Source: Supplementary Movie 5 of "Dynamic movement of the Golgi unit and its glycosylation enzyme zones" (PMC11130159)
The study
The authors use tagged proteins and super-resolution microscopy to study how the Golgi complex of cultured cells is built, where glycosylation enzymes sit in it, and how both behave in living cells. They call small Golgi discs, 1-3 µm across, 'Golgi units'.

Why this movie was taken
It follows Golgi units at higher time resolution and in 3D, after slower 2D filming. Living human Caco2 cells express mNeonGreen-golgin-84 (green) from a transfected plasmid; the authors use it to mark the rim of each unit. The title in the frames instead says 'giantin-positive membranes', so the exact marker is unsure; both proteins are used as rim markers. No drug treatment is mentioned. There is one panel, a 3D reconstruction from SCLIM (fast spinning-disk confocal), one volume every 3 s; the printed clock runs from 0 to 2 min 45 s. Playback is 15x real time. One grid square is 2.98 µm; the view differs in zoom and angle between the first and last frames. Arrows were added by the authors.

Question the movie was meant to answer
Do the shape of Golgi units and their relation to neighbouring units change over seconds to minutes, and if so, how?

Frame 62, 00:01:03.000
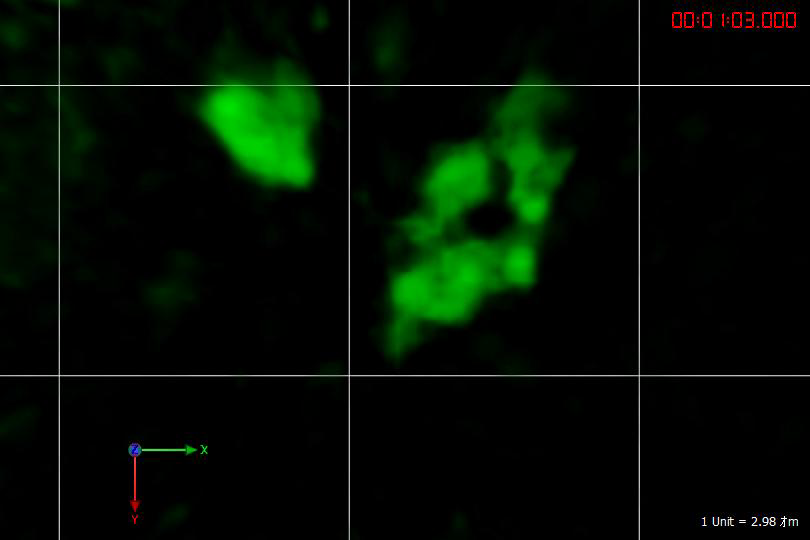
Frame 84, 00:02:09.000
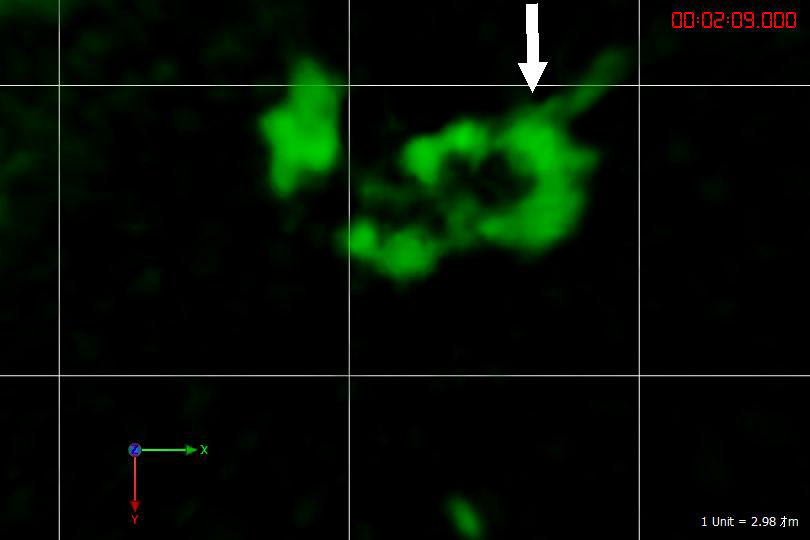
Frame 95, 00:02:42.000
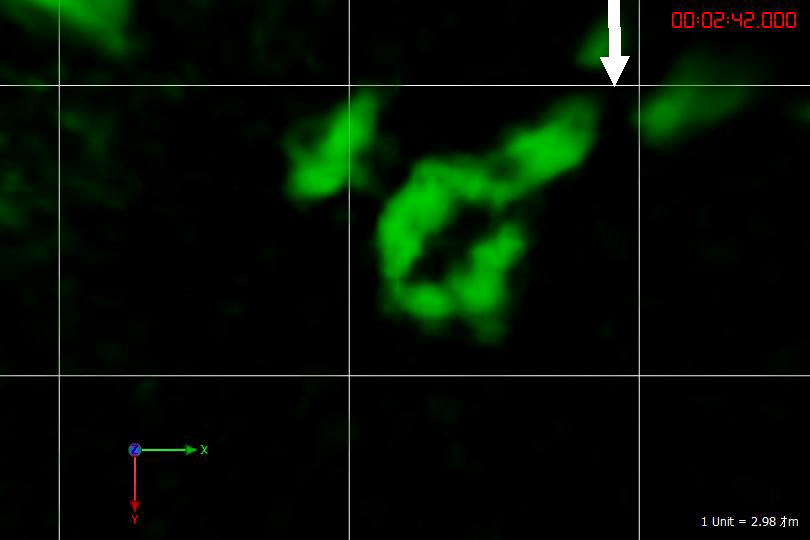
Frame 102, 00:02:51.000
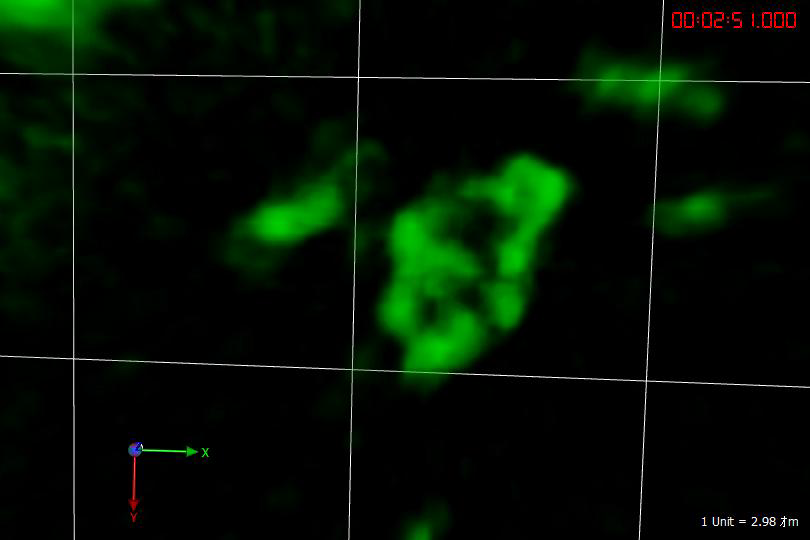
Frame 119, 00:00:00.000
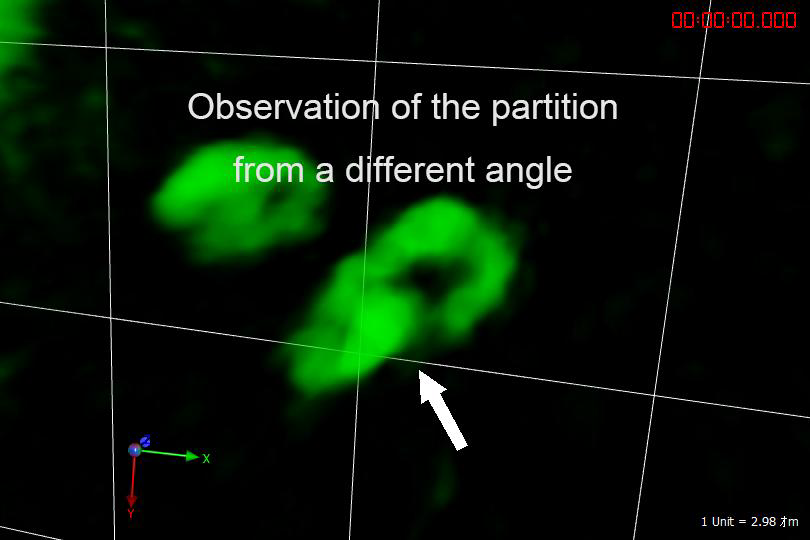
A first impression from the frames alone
A micrometre-scale piece parts within the outgrowth rather than at its base, and the stub is taken back. Seen: the outgrowth thickens and bends (135-147 s), gains a bulb and thin neck (156 s), shows a dark gap by 159-162 s, and its inner stub shortens into a knob and then rim by 168 s. Both viewing angles show this order, although they are the same recording. In the replay the gap lies farther out than the 156 s neck. Inference: a tubule under tension parts partway along, the retained part recoils, and a piece much larger than a typical transport vesicle leaves. This is division of a unit by budding at one end rather than reopening of the junction between the two original units, so fusion and fission would use different sites.

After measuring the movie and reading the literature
Golgi outgrowth snaps mid-way, as authors reported
In one recorded event, a small Golgi disc in a living cell stretched out an arm that parted partway along while its base sank back over several seconds; the paper's own figure legend already says the arm was cleaved in the middle.

First, what could not be tested: there is one marker and one event in rendered video, so membrane continuity, tension and the identity of the released piece as a new Golgi unit remain open.

What is seen, in 1 of 1 event: from 135 to 156 s an arm grows from the rim, thickens and bends. At 156 s it is about 2.2 um long with a shallow neck. At 159 s the brightest path drops to 13.5 at about 1.1 um from the rim, and at 162 s to 1.1, close to background. The tilted replay gives the same order; it argues against simple overlap but is the same recording. As a control, the ring itself broke 8 times in 57 frames at the same threshold, and every break rejoined at 41 or more. Only pieces beyond an outgrowth fell to 13 or less, here and at 72 s, the earlier cleavage the authors list.

The stub then shortens from about 1.6 um at 159-162 s to about 1.0-1.2 um at 168-171 s, near the level before the arm grew. It does not shorten in the first 3 s, and a knob is visible again at 171 and 180 s. This is slow re-absorption; elastic recoil is not shown.

The piece is about 1.0 x 0.55 um, larger than a typical transport vesicle, without a ring. Two objects could be its continuation by 165 s. Faint objects on the same line at 81-129 s mean that some of the arm may have arrived from outside. Division by budding and separate sites for fusion and fission are inferences from this one unit; the paper's slower movie shows separation by internal partitions.

Of four other movies opened, one (Movie 9) shows a similar sequence by eye, with GALNT6 in the arm and beside the outer pieces, but the arm is lost between volumes at 69-72 s. Movie 10 is a counter-example: a rounded end parts at its neck without an evident mid-shaft stub. Two are too slow.

The paper already reports the core finding. The Fig. 5c legend says the elongated rim 'is cleaved in the middle of the extension and is transported away', its panels show the shortened stub, and the movie description names the scission point. Elsewhere, fission along Golgi-connected RAB6 tubules and extension and retraction of matrix-positive Golgi tubules are known under drug treatment. What is left is a measurement of gap depth and stub shortening in one event.

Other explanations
1. A passing or docking element joins the rim and leaves again. For: faint objects lie on the same line at 81-129 s, some separate (120 s: 1086 px), and several others appear at 159-168 s. Against: bright, thick and continuous at 141-156 s in both views, with a stub left. Probability 0.17; a mixed contribution cannot be excluded.
2. Overlap in depth only. Against: joined in the tilted view too. 0.03.
3. A continuous thin tubule lacking enough golgin-84. For: rim-protein label only; 8-bit display floor. Against: the objects then move apart. Not excluded at 159 s (about 0.1), less likely later.
4. Motion within the 3 s volume. It could distort one frame; the gap persists and widens over 159-165 s. 0.03.
5. Rim patchiness or display threshold. Tested: 0 of 8 within-ring breaks falls below 41, against 13 and 1 for the gap.
6. Repeated frames: consecutive frames differ by 7-11 in frames 86-97; only frame 99 repeats 98, outside the event.

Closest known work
PMC11130159 (source, opened): same event and same reading of mid-extension cleavage. Left over: only numbers for the gap and for stub shortening, from one event.
PMC5665954 (opened at passages), nearest other paper: RAB6 tubules in HeLa; after blebbistatin washout fission occurs 'along the tubules close to membrane bulges'. Same: fission partway along a Golgi-connected tubule. Differs: RAB6/TGN membranes, drug washout, not a golgin-84 rim.
PMC4530959 (opened at passages): NRK Golgi tubules with matrix proteins including giantin; repeated extension and retraction, bending, dilated tips. Differs: brefeldin A plus PKA inhibitors.
PMC4021352 (opened at passages): motor-driven longitudinal tension proposed to aid scission of endosomal and ER-to-Golgi carriers, not Golgi units.
PMC9263219 (abstract only): ribbon as a balance of tubule formation and cleavage.

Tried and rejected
Straight-axis profile missed the curved outgrowth and gave false lows in frames 93-95; replaced by a brightest-path profile. First script failed on an import. Tracking the piece after 162 s was ambiguous, so no speed is claimed. Segmentation in Movie 9 fragments the unit, so that repeat rests on viewing. Tension or recoil rejected as unmeasured, with no shortening from 159 to 162 s. 'Different sites for fusion and fission' rejected: one unit, and the paper shows separations by partitions inside units (Fig. 5b). 'Division of a unit' rejected: no ring or enzyme on the piece.

